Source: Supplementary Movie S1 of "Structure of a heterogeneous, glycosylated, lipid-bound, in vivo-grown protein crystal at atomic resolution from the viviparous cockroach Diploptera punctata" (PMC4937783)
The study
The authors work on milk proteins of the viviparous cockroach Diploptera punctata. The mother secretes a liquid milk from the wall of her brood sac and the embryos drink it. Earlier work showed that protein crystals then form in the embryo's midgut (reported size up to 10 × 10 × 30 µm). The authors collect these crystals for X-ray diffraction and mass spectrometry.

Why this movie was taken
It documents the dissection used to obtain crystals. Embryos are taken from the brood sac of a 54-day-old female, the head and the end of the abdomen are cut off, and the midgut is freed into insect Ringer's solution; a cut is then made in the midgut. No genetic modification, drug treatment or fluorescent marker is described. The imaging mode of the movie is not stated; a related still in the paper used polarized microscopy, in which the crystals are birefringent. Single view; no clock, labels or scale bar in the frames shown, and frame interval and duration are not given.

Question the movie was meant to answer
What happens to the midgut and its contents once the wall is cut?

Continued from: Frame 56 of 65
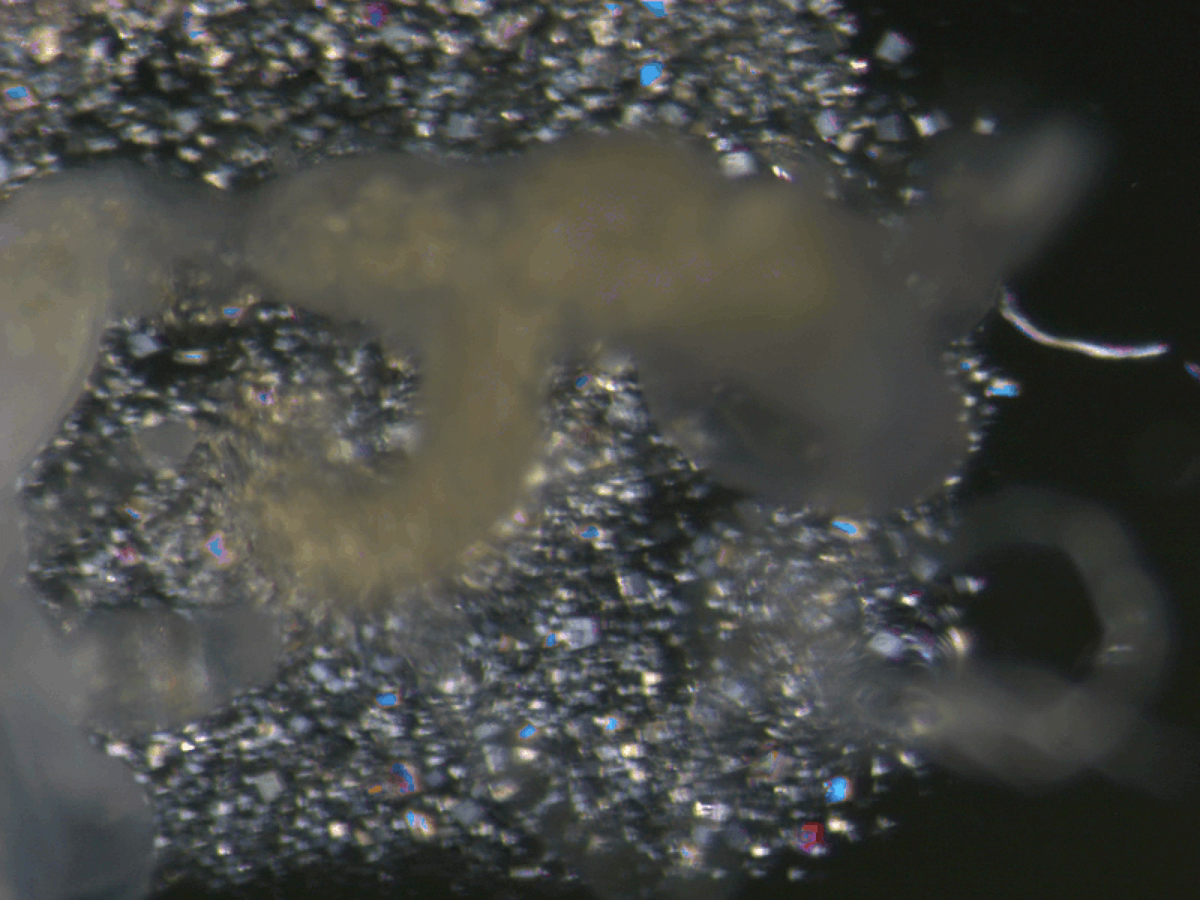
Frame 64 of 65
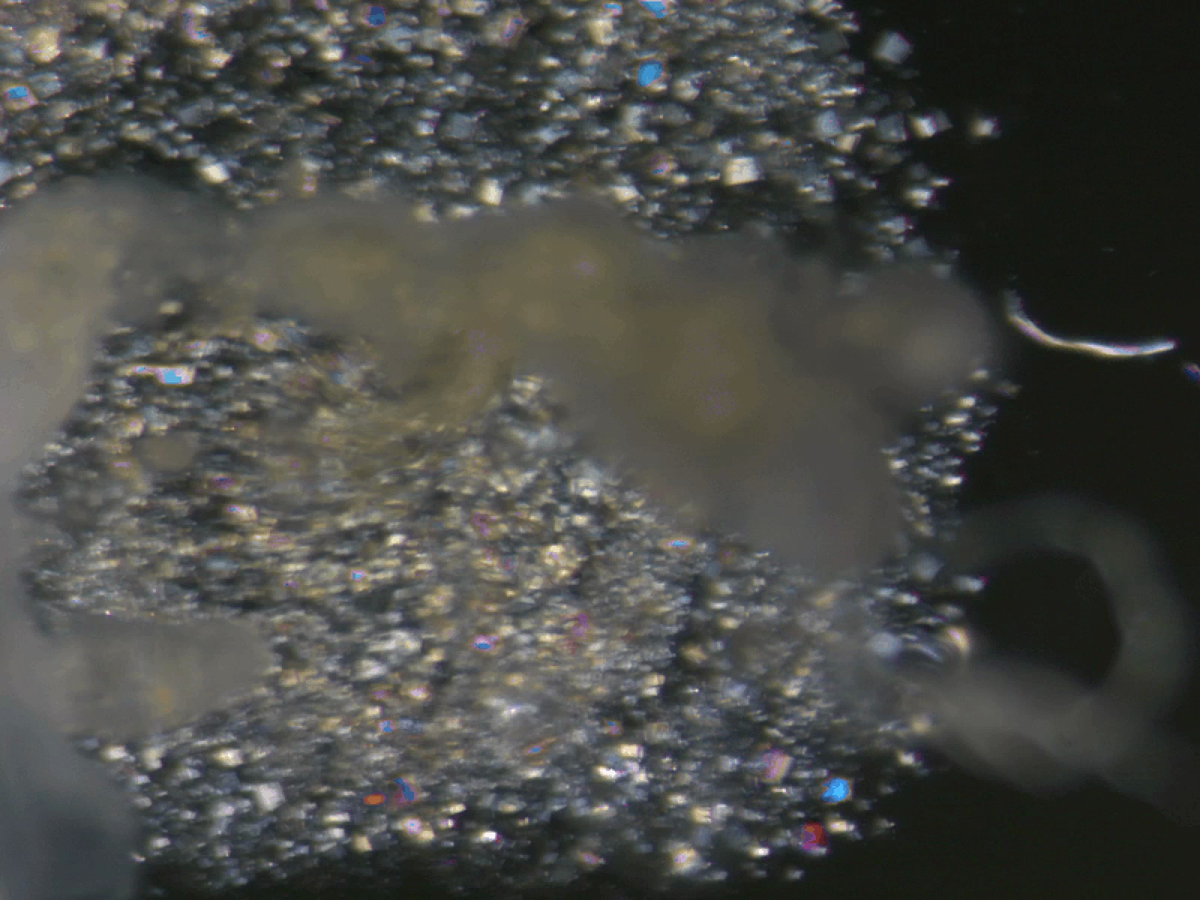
The midgut's second extrusion is falling apart into loose crystals, which confirms that the cord was packed contents and not a loop of gut. Its curled end frays first; the cord then straightens and broadens, and grains separate progressively from the tip toward the limb until only a faint stub is left. No empty tube remains. Little new slurry seems to replace what is lost, so the squeeze behind it has probably eased, and Ringer's thins the residual milk between crystals.

The freed grains spread as a patch and keep rearranging from frame to frame, most strongly toward the end of the interval, while crystals in the outer cloud stay in place. The motion is therefore local to the material just released, as expected for a heap of crystals slumping and spreading over an older, settled bed. The sideways streaks in the last frames also affect crystals that do not move, so they are blur and not a current. The blurred loop hardly moves and probably does not drive this phase.

The narrower limb sags inward, its end tissue rounds up, and it looks slimmer and patchier, consistent with partial emptying, though rotation and defocus could contribute. The crystals persist without visible dissolution.

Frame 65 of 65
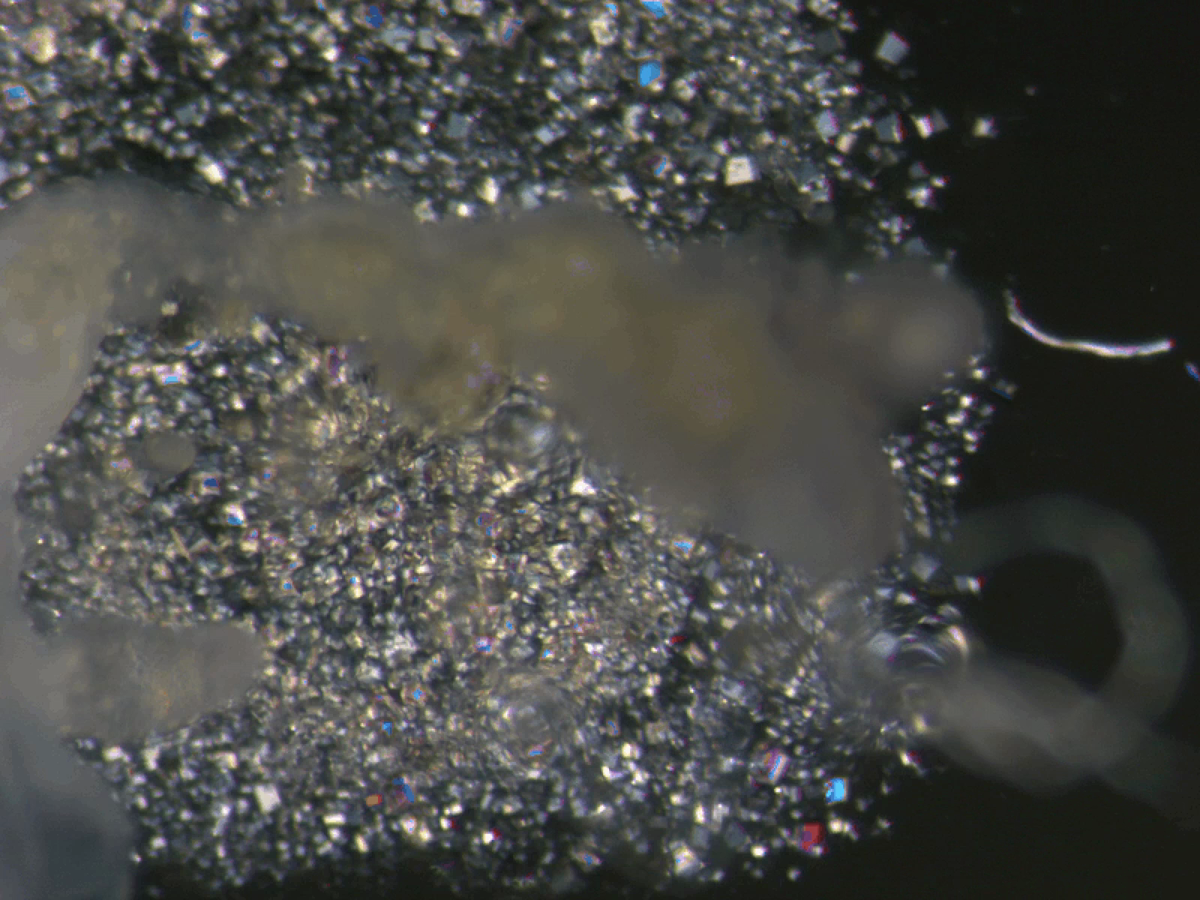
The midgut's second extrusion now lies as a dense bed of separate milk crystals, and that bed has not come fully to rest. Crystals in the fresh patch still change place from the previous frame, less than just before, while the outer cloud and marginal blocks stay put. The compact, angular look of the grains comes mainly from a sharper image, since stationary crystals lose their sideways streaks too. The freshly released material is therefore probably still spreading and settling over older crystals.

Only a short grainy stub remains on the narrower limb, with no fresh cord replacing it, so release there has at least slowed. The limb's opaque core suggests that some contents remain inside. Faint rings over the fan are probably crystals or droplets above the focal plane, which fits material that has not settled.

Crisp facets on the freed crystals show no visible dissolution in Ringer's over the movie. That supports loose crystals held in a weak, dilutable slurry, rather than anchored to the gut wall. In later work the contents of this midgut measured about pH 3.4 and its cells about 5.8, and the milk proteins were most stable in acid; its authors propose that they are stored in the lumen and broken down inside gut cells (PMC10310036).

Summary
The embryonic midgut is a thin-walled tube storing swallowed milk protein, which earlier work showed crystallises there. Times are frame numbers; real time is unknown, and the scene jumps at 41–42 and 55–56, probably because time is skipped or the gut was handled. At frame 1 the gut was packed and distended, with a small tuft that was probably the lip of the cut. By frames 5–6 contents emerged as a coherent lobe, and by frames 11–13 this had loosened into separate grains. Slow release continued to about frame 35, with a second cloud beyond the bend from about frame 15, probably fed from beneath the gut; the wider limb hardly narrowed. Facets were clear by frame 29. At frames 36–37, with instruments nearby, a broad tongue poured out, then broke into a fast fan of crystals (38–42) that crept more slowly by 50–53, while the wider limb became about a third narrower. At frame 56 a cord had emerged from a probable second opening; it crumbled by 64. At frame 65 the fresh crystals were still spreading beside a settled outer cloud. Residual pressure, wall tension and handling probably all drove release; the crystals themselves stayed sharp-edged.

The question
Once the wall is cut, the midgut sheds its contents as a dense slurry that separates into many loose, faceted crystals in the Ringer's. The movie answers this clearly for the contents: frames 5–13 show the first release, 29 the facets, 36–41 the burst, and 65 the final bed of crystals. It answers only partly for the wall. The gut keeps its width during the slow leak, then the wider limb slims during and after the burst (frames 34–52) and a crease deepens at the bend, which fits partial deflation. A roll of the limb could add to this, and defocus obscures how far the narrower limb empties. The driving force is unresolved. Identifying the crystals as milk protein rests on earlier work and on the study's diffraction and mass spectrometry, not on this movie.

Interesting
1. Freed crystals keep crisp facets in Ringer's (frames 29–65). In later work the midgut contents were acidic, about pH 3.4, and the milk proteins most stable in acid, with breakdown proposed inside the less acidic gut cells (PMC10310036). Persistence after leaving that lumen suggests that a change of fluid alone does not quickly dissolve the lattice. Persistence is clear, its cause a guess, since the pH of the Ringer's and the real time are not given. Test: time crystal dissolution across pH, with and without midgut extract.

2. Crystals differ widely in size within one gut (frames 53, 65). Nucleation may continue as the embryo keeps drinking, or large crystals may grow while others are digested or broken. The variation is clear, its cause uncertain. Test: measure size distributions in embryos of successive ages.

3. Crystals are unevenly distributed at frame 1: dense in the narrower limb, sparser in the wider one, with a few bright grains inside the pale end tissues. This could reflect regional crystallisation, digestion or transport. Confidence is low, because gut thickness and handling also matter and the grains at the ends are unidentified. Test: image intact guts in three dimensions and measure pH and protease activity by region.

